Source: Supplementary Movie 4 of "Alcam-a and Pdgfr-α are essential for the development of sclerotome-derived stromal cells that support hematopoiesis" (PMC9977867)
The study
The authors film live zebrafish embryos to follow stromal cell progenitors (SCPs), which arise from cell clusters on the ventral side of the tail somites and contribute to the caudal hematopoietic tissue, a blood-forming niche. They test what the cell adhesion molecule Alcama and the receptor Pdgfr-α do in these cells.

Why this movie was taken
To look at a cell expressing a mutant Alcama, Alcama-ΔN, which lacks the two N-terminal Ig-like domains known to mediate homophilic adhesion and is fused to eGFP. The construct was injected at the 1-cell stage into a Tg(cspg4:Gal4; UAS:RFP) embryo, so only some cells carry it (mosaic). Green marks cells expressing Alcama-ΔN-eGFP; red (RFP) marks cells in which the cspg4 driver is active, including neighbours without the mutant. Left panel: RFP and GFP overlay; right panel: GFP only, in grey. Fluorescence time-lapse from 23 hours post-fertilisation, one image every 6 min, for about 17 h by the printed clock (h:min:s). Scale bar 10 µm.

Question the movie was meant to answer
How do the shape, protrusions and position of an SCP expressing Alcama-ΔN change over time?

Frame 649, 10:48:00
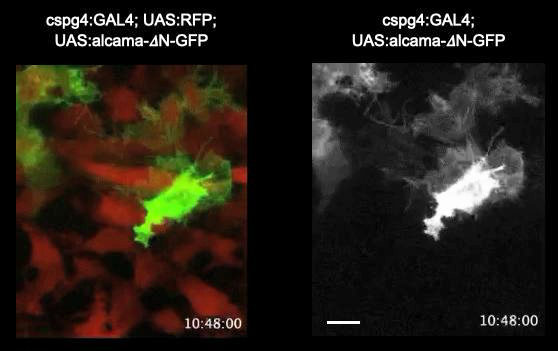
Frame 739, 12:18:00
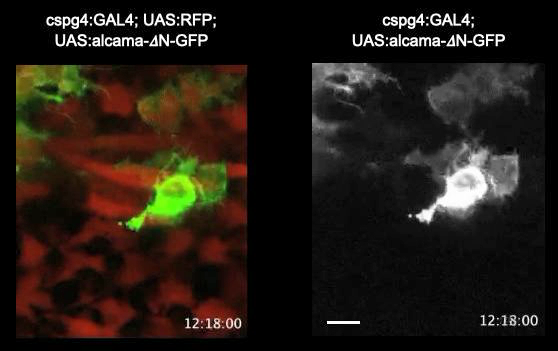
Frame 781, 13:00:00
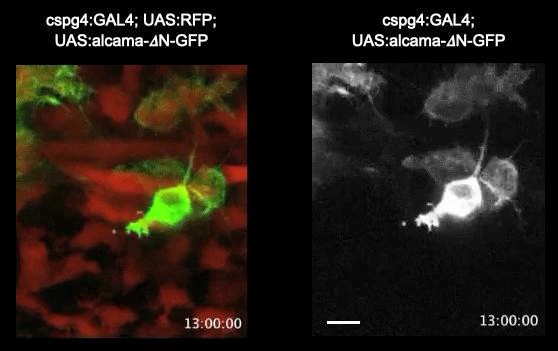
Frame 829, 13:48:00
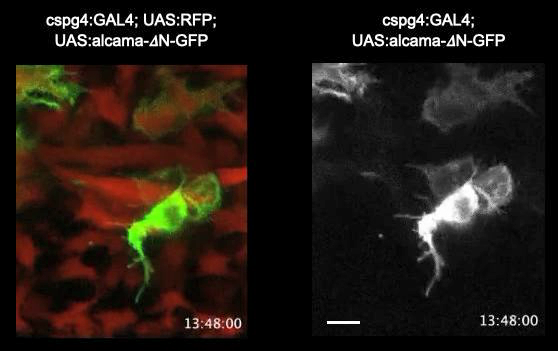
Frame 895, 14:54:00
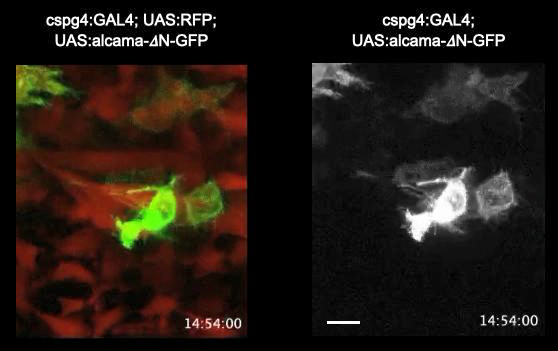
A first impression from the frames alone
A small Alcama-ΔN-positive streak stays for hours where an earlier thread ended. Seen: a streak about 5 µm long, roughly 10 µm from the nearest dim cell, recurs on the sheets from about 12:18 to 16:24 and drifts only slowly. At 10:06 the bright cell's side thread ends at nearly the same place, and at 11:06 a beaded faint line runs there. At 15:24 and 16:18 a faint line joins the streak to the dim neighbour. Inference: a thread tip may have held firmly and been left behind, or it may be the anchored end of the dim cell's very thin process. Either would be a lasting hold in mutant cells whose threads otherwise look transient. The notes do not describe it.

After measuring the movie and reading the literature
A mutant membrane streak stays put for hours
In one living zebrafish tail, one short streak of mutant adhesion protein stays near the tip of a neighbouring cell for nearly six hours, and the film does not settle whether it is the end of a thin process, another faint cell, or a piece left behind.

What is missing comes first. Deciding what this streak is needs the z-stack and a boundary or integrin marker, and neither is available. The one test of continuity I could run came out against a visible process for the first three hours: no link to any cell at 30 of 30 time points from 11:18 to 14:12.

The observation itself holds. One streak, in one embryo, is above background at 60 of 60 time points from 11:00 to 16:54, and a spot is there by 10:42. It is not red bleed-through. It drifts about 1.4 µm/h leftward, the general direction of most of the RFP tissue, near the tapered end of elongated RFP cells. The match is loose: the RFP edge moves faster and the two are poorly correlated. So "slow and lasting" is seen; "held firmly" is not shown.

The reader offered two origins. For a thread tip left behind, the evidence is thin: after the 10:06 thread, the site shows only a faint sheet, and the spot precedes the thread of 11:12. Yet the long gap keeps a detached piece of that sheet possible. One compact dot that was clearly shed lost contrast and moved about 10 µm in an hour, unlike the streak, but that is a single comparison with gaps in its track. For the end of a thin process of the dim cell: the streak brightens at first, lengthens toward that cell, and is joined to it without an obvious bright thread across the gap at 5 of 27 later time points, plus two seen only by eye. The later fall in brightness, and the chance that a new process met a separate object, count against it. I give the process about 47%, another faint cell 28%, and a remnant 22%.

No separate streak lasting hours was seen in 3 other movies on sampled frames. My automatic search there was not specific enough to count, and none is a matched ΔN control. The contrast with "transient" threads is only partly tested.

In the source paper, Fig. 2 and Supplementary Fig. 2 do not mark the streak, and the text read does not mention it. Its nearest statement is that alcama morphant cells touch only at the tip of an elongated protrusion; sclerotome-derived tenocytes also send long processes. What remains new is only the duration of one streak, so interest is low. Cause, mechanism and any role of Alcama-ΔN are untested.

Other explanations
1) Edge or end of another faint GFP cell, or weak GFP in one of the elongated RFP cells, about 28%. For: it stays near the tapered end of those RFP cells and other faint, blurred GFP cells lie close by. Against: no cell outline emerges around it, and late on it joins the dim neighbour.
2) Detached remnant of a thread or sheet, about 22%. For: no link at 30 of 30 early time points, and threads reach the site at 10:06 and 11:12. Against: at 10:24-10:36 only diffuse sheet is at the site, the spot precedes the 11:12 contact, and the signal first rises. The one clearly shed object, a compact dot from the bright cell, behaved differently: it stayed near its cell for about 1 h, then moved about 10 µm between 13:00 and 14:00 while its contrast fell from 111 to 43 (n = 1, missing in several images, so identity across gaps is assumed).
3) Artefact, about 3%: not supported, given 60 of 60 detections and poor match to red.

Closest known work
PMC9977867 (source, opened) is nearest: contact reduced to the tip of an elongated protrusion in alcama morphants. Same: thin process ending in a small contact, reduced Alcama function. Differs: knockdown, contact between migrating SCPs, no duration found in passages read.
PMC6235400 (opened, passages): sclerotome-derived tenocytes send processes averaging 40 µm into the intersomitic space. Same: lineage and long thin processes. Differs: no Alcama manipulation; mediolateral; site here unproven.
PMC10698254 (opened, passages): review of migrasomes in zebrafish gastrulation. Same: membrane left by moving cells in embryos. Differs: vesicles, earlier stage.
PMC11081009 (opening only): retraction fibres left by retracting protrusions.
Left as new: only the duration (nearly 6 h) of one ΔN-positive streak.

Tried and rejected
'Anchored to the RFP cell': narrowed to 'drifts in the same general direction', since edge and streak drift apart at 1.2-3.7 px/h and correlation is weak or negative. 'Other threads are transient': only partly tested; in 106 image pairs a mean 57% of pixels of features scored as threads of 5 µm or more remain within about 1 µm in the next image, a mask that includes static corners of cells. Continuous process throughout: rejected as unshown (0 of 30 early links). Left behind by the 10:06 thread: not supported. First dot tracker jumped onto the cell; replaced. Automatic streak search in Movies 3 and 5: not specific, not counted. A colour sheet of Movie 3 failed on a missing file. Lengths at 11:00, 11:12, 14:48, 15:24 and 15:48 merge with neighbours.

